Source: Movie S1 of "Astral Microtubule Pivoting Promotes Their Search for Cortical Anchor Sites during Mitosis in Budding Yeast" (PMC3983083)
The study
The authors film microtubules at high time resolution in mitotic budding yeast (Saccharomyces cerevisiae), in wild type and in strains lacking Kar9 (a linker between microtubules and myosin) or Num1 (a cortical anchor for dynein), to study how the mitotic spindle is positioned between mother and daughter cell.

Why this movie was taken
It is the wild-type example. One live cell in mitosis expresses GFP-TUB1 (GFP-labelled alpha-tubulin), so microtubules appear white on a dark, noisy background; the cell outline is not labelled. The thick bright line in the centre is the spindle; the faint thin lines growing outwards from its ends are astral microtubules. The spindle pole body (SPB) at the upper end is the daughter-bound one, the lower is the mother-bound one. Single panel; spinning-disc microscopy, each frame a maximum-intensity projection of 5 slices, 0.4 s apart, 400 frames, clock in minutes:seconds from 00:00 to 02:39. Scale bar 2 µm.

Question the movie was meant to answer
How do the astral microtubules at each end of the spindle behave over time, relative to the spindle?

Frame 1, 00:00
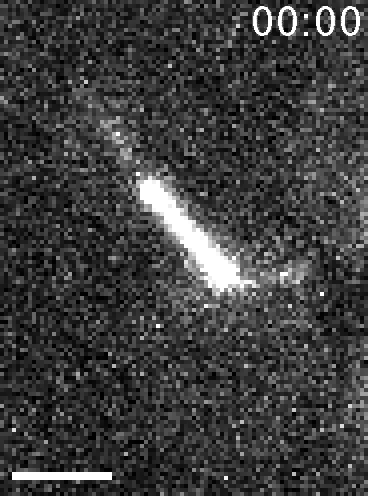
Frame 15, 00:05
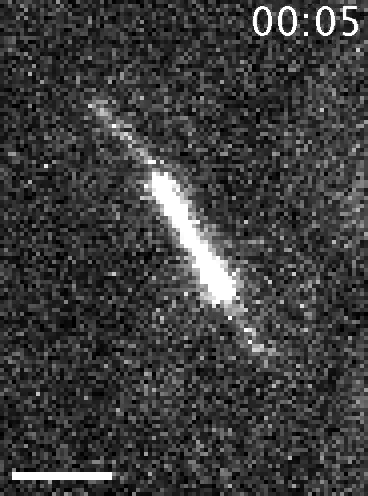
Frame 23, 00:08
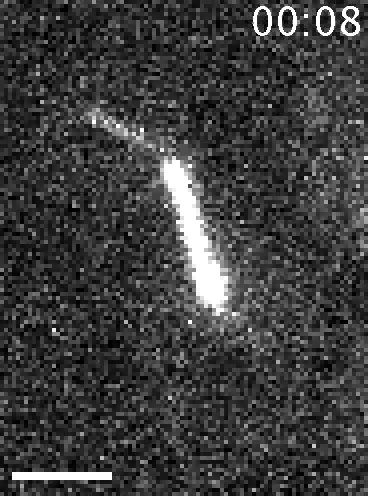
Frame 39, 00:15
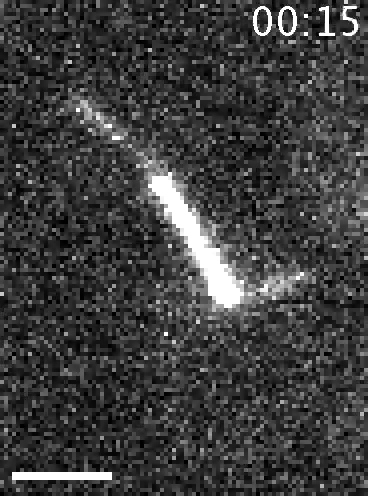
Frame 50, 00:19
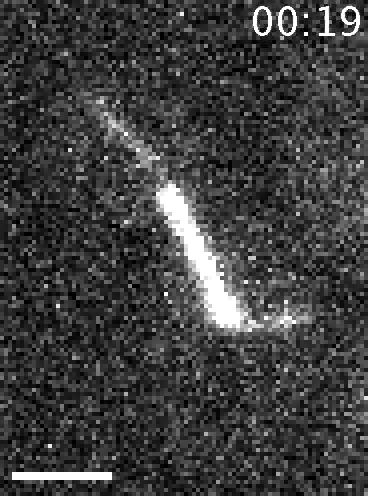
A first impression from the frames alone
Astral microtubules pivot about their SPBs within seconds, at either pole, without the spindle turning equally. Seen: the mother-bound microtubule swings between steep and near-axial headings at frames 8-15, 46-50, about 78-82 and 393-400. The daughter-bound one does the same at frames 129-134, 208-211 and 293-297. Length stays roughly constant and the spindle usually turns only a few degrees. Established: growth and shrinkage of 1-2 µm/min cannot replace a micrometre-long microtubule in 1-2 s, so the filament itself must rotate at its base. Inference: the SPB outer plaque acts as a flexible hinge, and pivoting lets a few microtubules sweep much cortex without regrowing. The notes judge the largest swings to exceed the thermal pivoting reported in fission yeast, so brief motor pulls, elastic release or cytoplasmic flow may add to them.

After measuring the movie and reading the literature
Yeast astral microtubules swing around spindle poles
In one dividing yeast cell the thin microtubules at each end of the spindle swing like hinged rods, by up to about 80 degrees within one to two seconds while the spindle turns only a few degrees, as the source paper itself reports and plots for this same cell.

Not testable here: which motor acts, whether the spindle pole is a free hinge, and cytoplasmic flow. The movie has one label, one cell and no depth.

What is seen is solid. Budding yeast position the spindle with a few astral microtubules anchored at its poles. Of seven rapid swings named by the first reader, six could be measured and all six are present; the seventh is on a stub too short to measure. The mother-bound microtubule, about 1.6 um long, went from 44 to -9 degrees relative to the spindle in 2.4 s, from 21 to 65 in one 0.4 s frame, and from 0 to 85 in 1.2 s. The daughter-bound one swung from 0 to -77 degrees in 2 s. The spindle turned only a few degrees. A synthetic static rod in the same movie gives almost no motion, so the tracker does not create it. The filament usually passes through intermediate angles and leaves its old one, so most swings are rotation and not replacement, although some old-angle signal remains in two or three of eight jumps.

Some results narrow the claim. At the daughter pole, about half of the relative motion in the first 52 s is the spindle turning under the microtubule, and the rest is near thermal size. One daughter swing is only about 20 degrees within the frames named. Two branches coexist late in the movie.

At the mother pole, thermal motion alone predicts about 8 square degrees per second, and 125-180 is measured with dim frames or the biggest swings removed or kept. Active forces therefore probably dominate there. Two of four other movies repeat the fast pivoting; the three trusted poles in the two kar9 deletion movies are slow, and one untrusted pole is not.

The source paper is about exactly this. Fig. 1C plots the angles for this cell, Figs 2-3 and Table 1 quantify them and compare with thermal motion, Fig. 5 draws the lateral search, and the Discussion proposes the free joint. A review gives about 3 square degrees per second for thermal pivoting in fission yeast.

One leftover: in this cell the mother microtubule pivots about eight times faster than the daughter one, against the paper's average (daughter 28.4, mother 5.2, the latter from two microtubules). That is one cell, and ordinary variation or a striking example explains it. The finding is real and already published.

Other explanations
1. Different microtubules at successive angles. For: the 49-50 jump has no intermediate frame; some old-angle signal stays in 2 or 3 of 8 jumps; two branches near frames 388-395. Against: intermediate angles in three swings; old angle empties at 49-50 and 36-37. About 8% for the named early swings.
2. Whole-spindle rotation. For: accounts for about half of daughter D in frames 1-130 (19-23 to 9-13). Against: spindle D 5-9 and 1-5 deg in the large swings; mother D is unchanged in the cell frame (180). Rejected for large swings, contributory for small daughter ones.
3. Out-of-plane tilt amplifying the projected angle. For: maximum projection; dimming at frames 17-22. Against: projected length 1.2-1.9 um in most jumps; excluding dim frames leaves D 134; the paper estimates about 30% inflation. Not directly tested; about 10% as main cause of any one jump.
4. Purely thermal pivoting. For: fits kar9 deletion in Fig. 3; cannot be excluded for the daughter in frames 1-130. Against: 15- to 20-fold excess and null test at the mother pole. Under 5% there.
5. Noise or mis-tracking. Static synthetic rod D 0.2, on-ridge 52 against off-ridge p95 5. Rejected for named events; may add steps at frames 17-19 and 88-90.

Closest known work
PMC3983083 (source, opened): the same finding in the same cell, quantified in 9-10 cells per strain. Nothing in the first reader's observation is new beyond it.
PMC4127178 ('Swinging a sword', opened, passages): nearest other paper; review of pivoting as a search, thermal D 0.001 rad2/s (about 3.3 deg2/s) for a 1.5 um fission yeast microtubule, ATP-independent, and budding yeast angular movement attributed to myosin V. Same concept; it gives no mother-pole figure in the passages read.
Abstract openings only: PMC4863148 (pivoting in kinetochore capture, fission yeast meiosis), PMC6533735 (motor-driven pivoting in spindle assembly), PMC7895971 (Kar9 asymmetry not well coupled to stable alignment).
Left over: one cell in which the mother-bound microtubule is the faster one.

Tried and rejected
First tracker lost the dim mother microtubule and sometimes took a short collinear astral microtubule into the spindle. A check's statistics failed and were redone in a check. Spindle to mother-microtubule coupling: weak, r 0.15-0.19. Sawtooth reading (6 jumps up, 2 down, skew 0.85): dropped, only 8 jumps, some in dim frames. S5 lower pole D 142 discarded: ridge in 81% of frames and angles filling the search window; this choice removes a value that went against the kar9 pattern. S2 lower pole lies close to the edge of the spindle signal, so its D of 6.8 is less sure. S3 late frames discarded because the tracker followed the spindle. Six searches found no separate report of the mother-pole excess.

